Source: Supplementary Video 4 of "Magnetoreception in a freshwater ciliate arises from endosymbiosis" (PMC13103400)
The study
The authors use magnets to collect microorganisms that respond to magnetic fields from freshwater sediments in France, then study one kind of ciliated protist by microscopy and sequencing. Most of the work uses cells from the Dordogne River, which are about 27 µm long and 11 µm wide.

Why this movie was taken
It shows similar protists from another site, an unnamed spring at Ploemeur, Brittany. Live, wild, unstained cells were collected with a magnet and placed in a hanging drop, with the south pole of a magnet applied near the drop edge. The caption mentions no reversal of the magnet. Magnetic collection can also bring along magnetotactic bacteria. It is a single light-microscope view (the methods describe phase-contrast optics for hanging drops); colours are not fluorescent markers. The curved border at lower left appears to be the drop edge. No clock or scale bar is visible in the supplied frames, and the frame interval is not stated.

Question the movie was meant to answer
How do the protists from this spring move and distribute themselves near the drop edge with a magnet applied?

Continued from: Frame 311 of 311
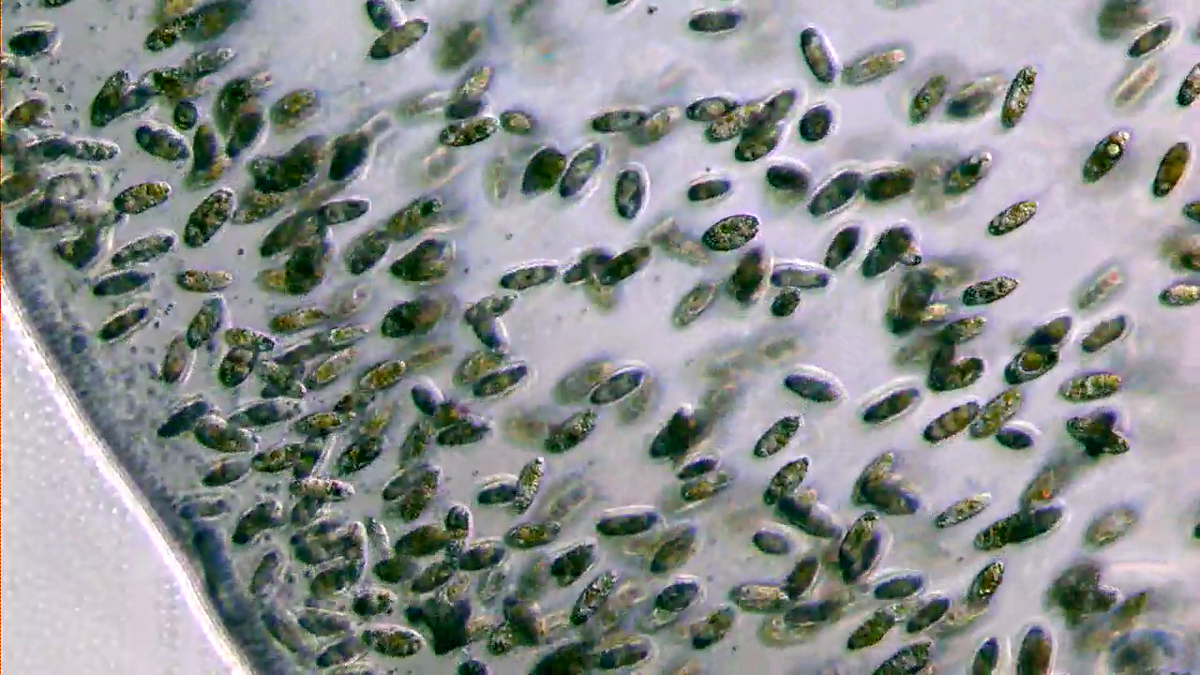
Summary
These protists are self-propelled swimmers, probably driven by cilia too fine to see here. A magnetic moment, from crystals they make, bacteria they eat or symbionts, would let a field turn them without supplying thrust. At frame 1 they already crowd along the drop edge, behind a fringe of small round particles that the legend identifies as magnetotactic cocci. In the open water about two thirds to four fifths of separate cells lie within 30 degrees of perpendicular to the edge throughout the movie. Cells swim both ways along that axis past slowly drifting specks, so bulk flow is not what carries them. Individuals can reverse: one clear cell approaches the edge, stops and backs inward much faster without a U-turn (frames 242–258), and another probably runs inward, stalls and returns (126–175). The upstream crowd packs tightly at frame 95, then frays. A strip beside part of the border empties by 140, partly refills by 167, and by 267–311 the middle of the edge is looser. Knots of cells form and break without lasting adhesion. The result is two-way traffic with a crowd still near the edge, not progressive accumulation.

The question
Near the edge, the protists form a dense but shifting crowd, with many cells lying roughly perpendicular to the border while swimming both toward it and away, in runs that can end in reversal. The movie answers the descriptive question well: frames 1 and 95 show the crowding, 37–64 traffic tilted inward, 140–155 traffic tilted edgeward, 242–258 a reversal, and 140–167 the emptied and refilled strip. It does not show how the crowd first formed, nor absolute speeds, since frame interval and scale are missing. It also cannot establish by itself that the magnet causes the distribution: an oxygen gradient could run along the same line, and there is no reversal of the magnet, magnet-free period or non-magnetic control. In the paper's film of Dordogne cells, whose magnet is flipped partway through, the crowd leaves the edge after the flip, which supports magnetic control in that population.

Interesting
First, neighbours share an axis yet swim oppositely (frames 167 and 297). Because a single cell can reverse along its own axis, differences in magnetic polarity are not needed. I am confident of the reversal at 242–258, less so of its trigger. Multicellular magnetotactic prokaryotes make similar excursions near oxygenated drop edges [PMC11480751]. Tracking individuals at several uniform oxygen levels and field strengths would show whether oxygen sets the reversal rate.

Second, some cells turn through the shared tilt or stay across it (frames 228 and 297–311). They may have weak or oblique moments, strong self-steering, or contact with a surface. I am moderately confident, because depth hides some contacts. Turning rates in rotating fields, followed by electron microscopy of the same cells, would test this.

Third, the crowd pulls back from part of the border (140), returns (167), and later loosens along the middle of the edge (267). Cells may avoid high oxygen or crowding, or reversals may simply fluctuate, and exchange in depth could also thin the strip; confidence in the cause is low. Oxygen microsensors, changed gas above the drop and three-dimensional tracking would help.

